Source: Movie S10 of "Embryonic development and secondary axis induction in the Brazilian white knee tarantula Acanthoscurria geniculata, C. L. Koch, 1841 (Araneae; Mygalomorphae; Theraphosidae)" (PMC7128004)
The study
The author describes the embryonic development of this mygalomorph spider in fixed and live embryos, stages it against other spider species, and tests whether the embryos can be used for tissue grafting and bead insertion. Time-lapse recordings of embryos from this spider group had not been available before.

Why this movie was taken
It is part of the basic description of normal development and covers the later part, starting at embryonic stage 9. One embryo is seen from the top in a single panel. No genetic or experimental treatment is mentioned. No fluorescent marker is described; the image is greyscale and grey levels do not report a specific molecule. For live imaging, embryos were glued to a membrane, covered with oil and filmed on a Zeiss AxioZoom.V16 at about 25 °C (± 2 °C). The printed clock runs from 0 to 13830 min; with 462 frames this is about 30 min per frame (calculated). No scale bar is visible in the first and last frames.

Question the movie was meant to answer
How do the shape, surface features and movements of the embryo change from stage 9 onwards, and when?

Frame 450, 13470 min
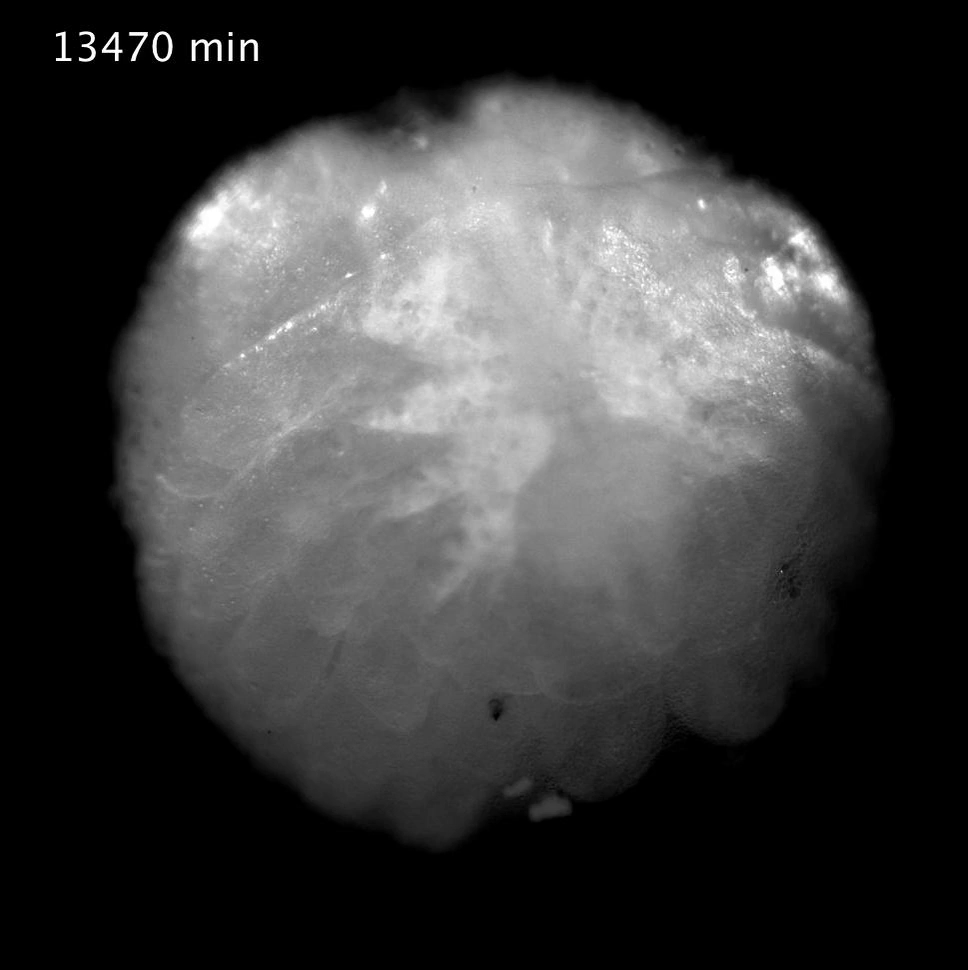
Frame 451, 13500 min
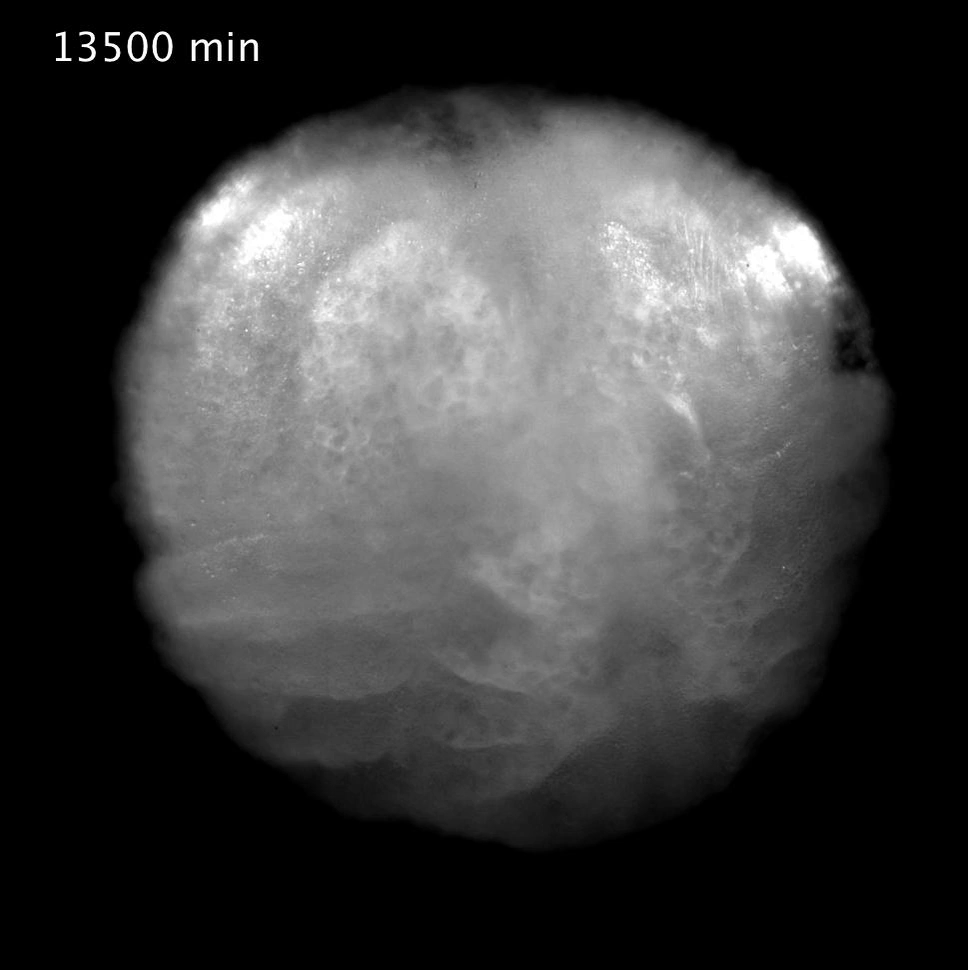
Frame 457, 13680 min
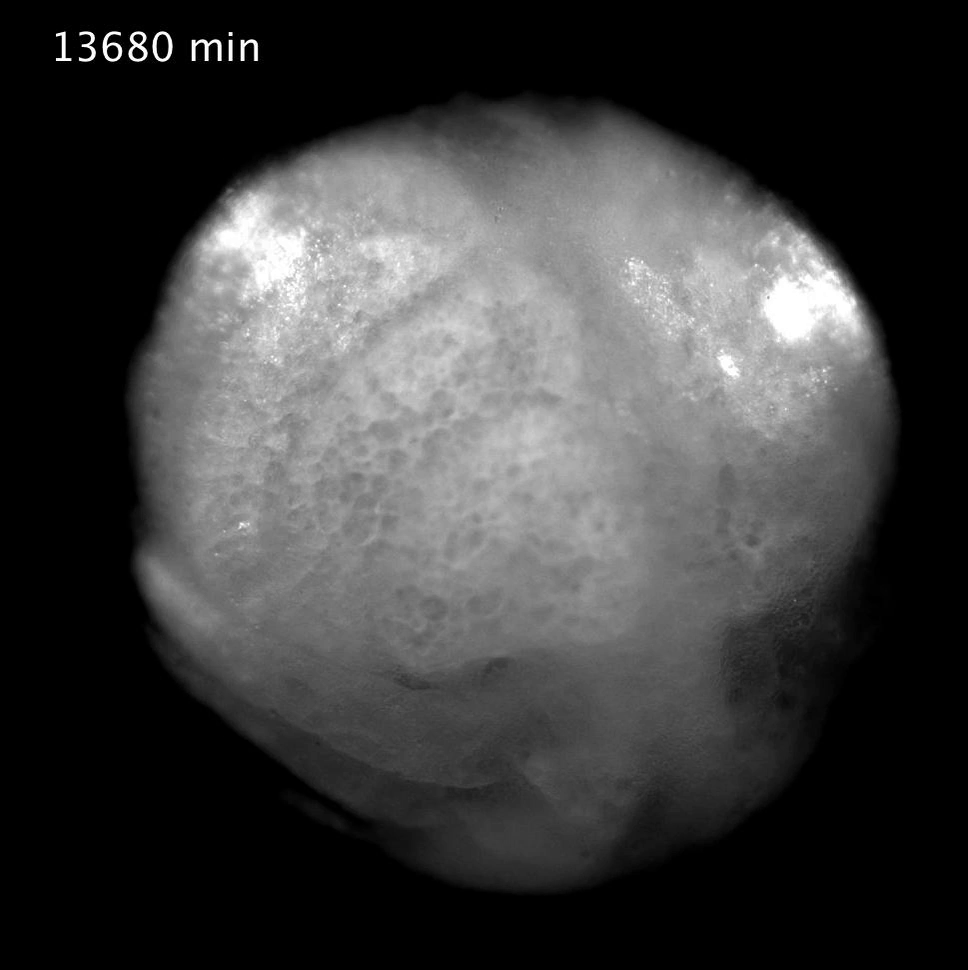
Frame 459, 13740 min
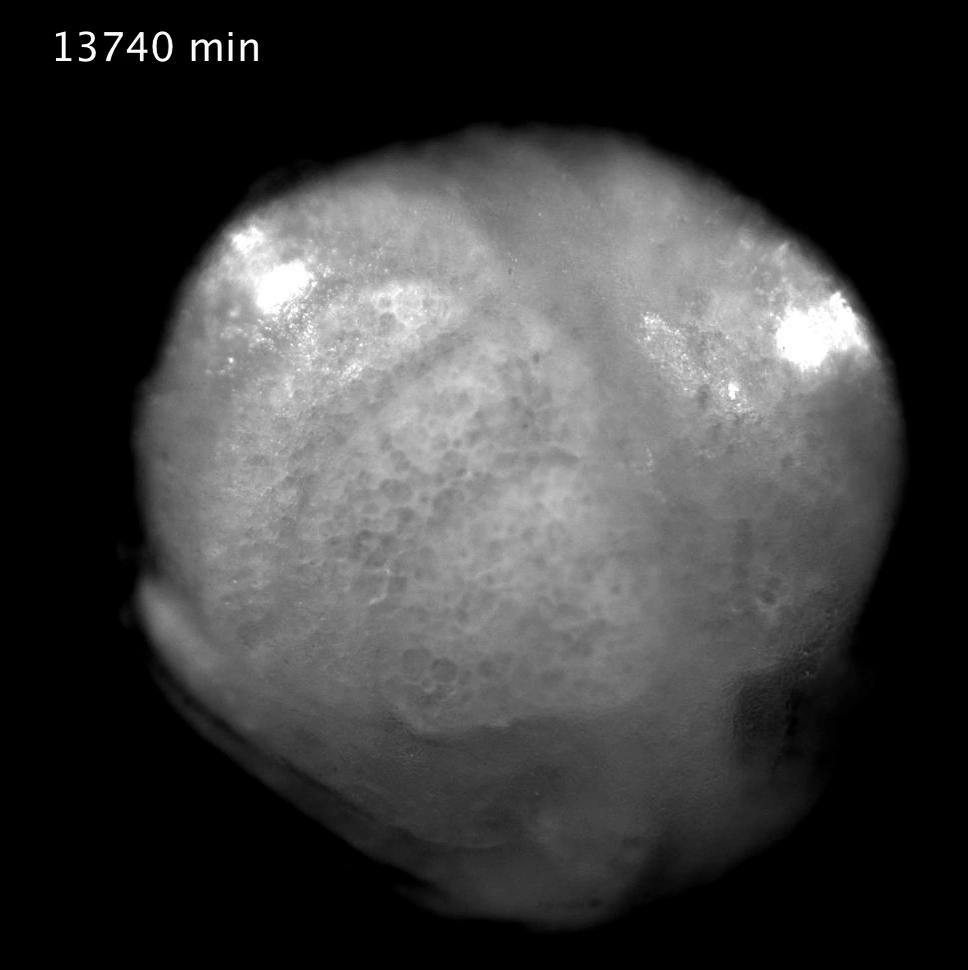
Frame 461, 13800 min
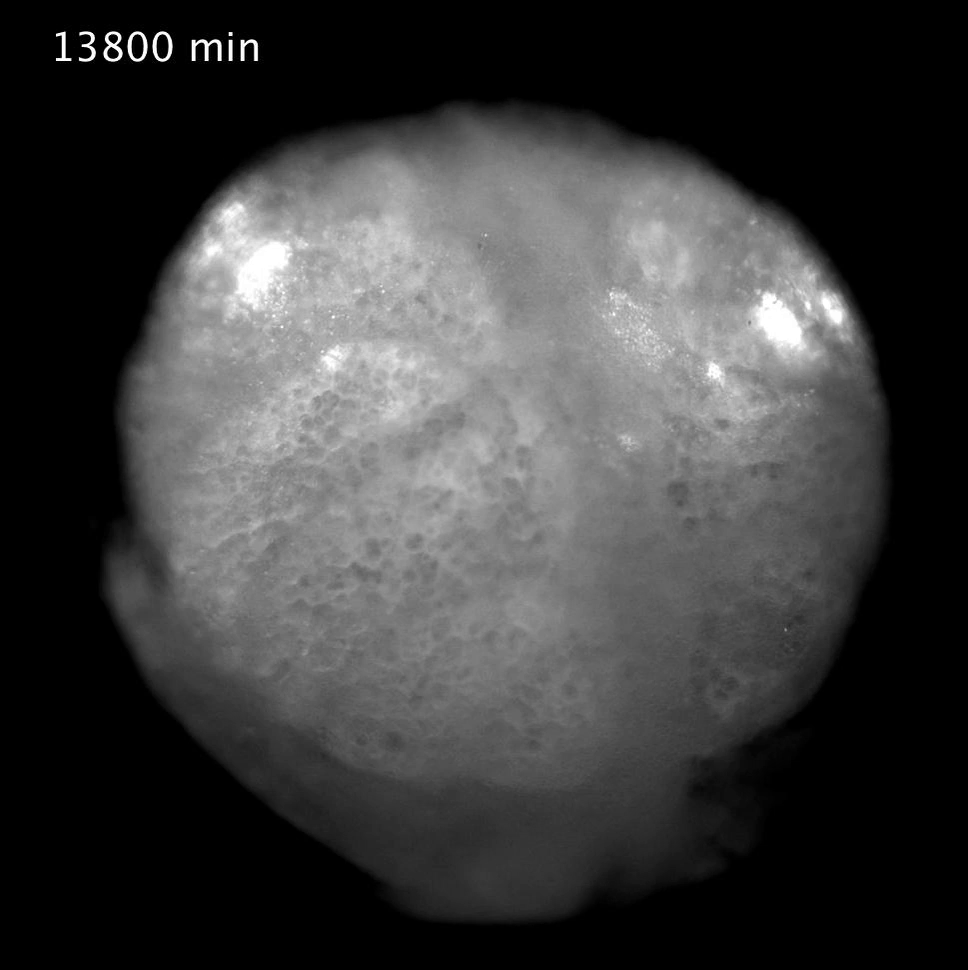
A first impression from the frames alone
The pre-hatching roll carries the egg teeth to the side where the body later emerges. Seen: from 13020 to 13470 min the roll carries the left egg tooth near the lower margin and the right tooth toward the lower right flank. A dark hollow lies close to that lower right position at 13680 to 13740 min, and at 13830 min the prosoma and legs are free at the lower side with the covering left as a cap at the opposite end. Established: in another spider the membranes first rupture around the pedipalps. Inference: the roll may aim the egg teeth at the future opening, and the hollow could mark a tear or loosened fold. The match is spatial only and the rupture is not seen.

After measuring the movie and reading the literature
Tarantula's pre-hatching roll; suspected shell tear is not one
In one filmed tarantula embryo, a roll inside the motionless eggshell carried the egg teeth toward the side where the body later came out, but the dark hollow suspected of being a tear lay underneath shell that was still in place.

Whether the egg teeth make the first tear, and whether the roll aims them, could not be tested: no tear is visible, the view is from one side every 30 min, and only one hatching is shown in this movie.

A tarantula embryo near hatching carries a pair of pigmented egg teeth at the bases of the pedipalps. The first reader noted that a late roll takes them toward the side where the body emerges, and suspected that a dark hollow there was a tear.

The roll is real in this embryo. Both teeth sweep together toward the lower and lower right margin; the left one turns about 37 degrees between 13020 and 13470 min, and the movement had begun before 13020 min. The embryo moves within its shell: a shell speck stays within about 2 pixels from frame 370 to 455, except for a 4-pixel shift of the whole egg at frame 450. Then the embryo flips, the opisthosoma faces the camera, and both teeth are lost from view. The spatial match is therefore between a tooth's last visible position and a hollow seen after it had moved on.

The hollow is not a tear, at least until 13650 min. It appears at 13530 min, earlier than reported. Shell texture stored from before the flip is found over it in 5 of 5 frames, and more strongly at the right tooth's last site. The hollow slides about 59 pixels under a shell that moves no more than one. It ends beside the waist of the hatched animal. I infer that it is the notch between opisthosoma and prosoma or legs. At the left tooth's last site shell is also found in 5 of 5 frames, but weakly, so a short slit there remains possible.

Shell texture is lost at 13680 min, when the outline bulges downward and a strip separates at the lower left. That may be the opening, or a leg.

In Movie S11 the one embryo seen to hatch also turns first, and the legend already says that turning might let the egg tooth perforate the membrane. Movie S7 ends before hatching; its dark marks drift slowly with no flip. In Cupiennius, rupture invariably starts around the pedipalps, attributed to egg-tooth pressure. Because the teeth sit on the part that emerges first, finding them on the exit side needs no aiming. What is left is a measured version of the author's suggestion and a correction about the hollow.

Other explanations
1. The roll aims the teeth and they start the tear. For: the author suggests it; in Cupiennius rupture invariably starts around the pedipalps; in S11 a dark mark, possibly a tooth, moves toward the side that later bulges. Against: the teeth are out of sight for 5-6 h before emergence (1 of 1 hatching), and shell is still found at both last visible tooth sites until 13650 min (5 of 5 frames each, weak at the left). Teeth start the tear out of view: about 50%. Roll has an aiming function: about 10%, untested.

2. The hollow is a tear or loosened fold. Contradicted in 5 of 5 frames, 452-456, and by its motion relative to the shell. From 457 the texture test no longer works, but the hollow is continuous with the earlier one. About 5%.

3. The opening starts at the lower left, where a separated strip shows from 13680 min. The strip may instead be a leg or lifted membrane. About 35%.

4. The whole egg turned (gravity, drift, glue), or focus or lighting changed. Excluded up to 13620 min by the fixed shell speck and texture.

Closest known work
Nearest: PMC7128004 (source; opened by passage search): same species, same turn, same suggestion of perforation by the egg tooth. What is left as new is only the tracking of the teeth against a shell reference and the finding that the hollow lies under shell.
PMC3141654 (Cupiennius salei; opened): egg teeth on the proximal pedipalp segment; rupture invariably starts around the pedipalps, likely initiated by egg-tooth pressure. The passages read mention no pre-hatching roll, and the teeth there are on an embryonic cuticle.
PMC8896363 (Phalangium opilio; opened): egg tooth at the prosomal margin; the passages read mention no roll and no link to the rupture site.
Other searches gave nothing closer in openly licensed text; this is not proof of absence elsewhere.

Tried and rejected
First egg-tooth tracker (local dark minimum) drifted before frame 448; replaced by template matching, whose frame-450 right-tooth match was rejected. A dark network at the right-tooth site at 450 looked like cracked shell, but the same reticulate patch is there at frame 380 and remains after the tooth leaves. A 4 px shell shift at 450 looked like local pressing by the tooth, but all four sectors shift alike. I first judged the left-tooth site unreadable; larger windows find shell there, weakly. S11: the colour-dipole angle moved in the hatching egg while a neighbour held 64-68 deg to 255 min, but the neighbour also changed once the eggs were pushed, so it is qualitative only; automatic dark-mark tracking lost its target at times, and a bulge centroid was contaminated by another egg. S7: two dark marks also drift, 74 and 24 px net in 47 h with reversals, so slow shifting is not special to the hours before hatching; no flip is seen there.

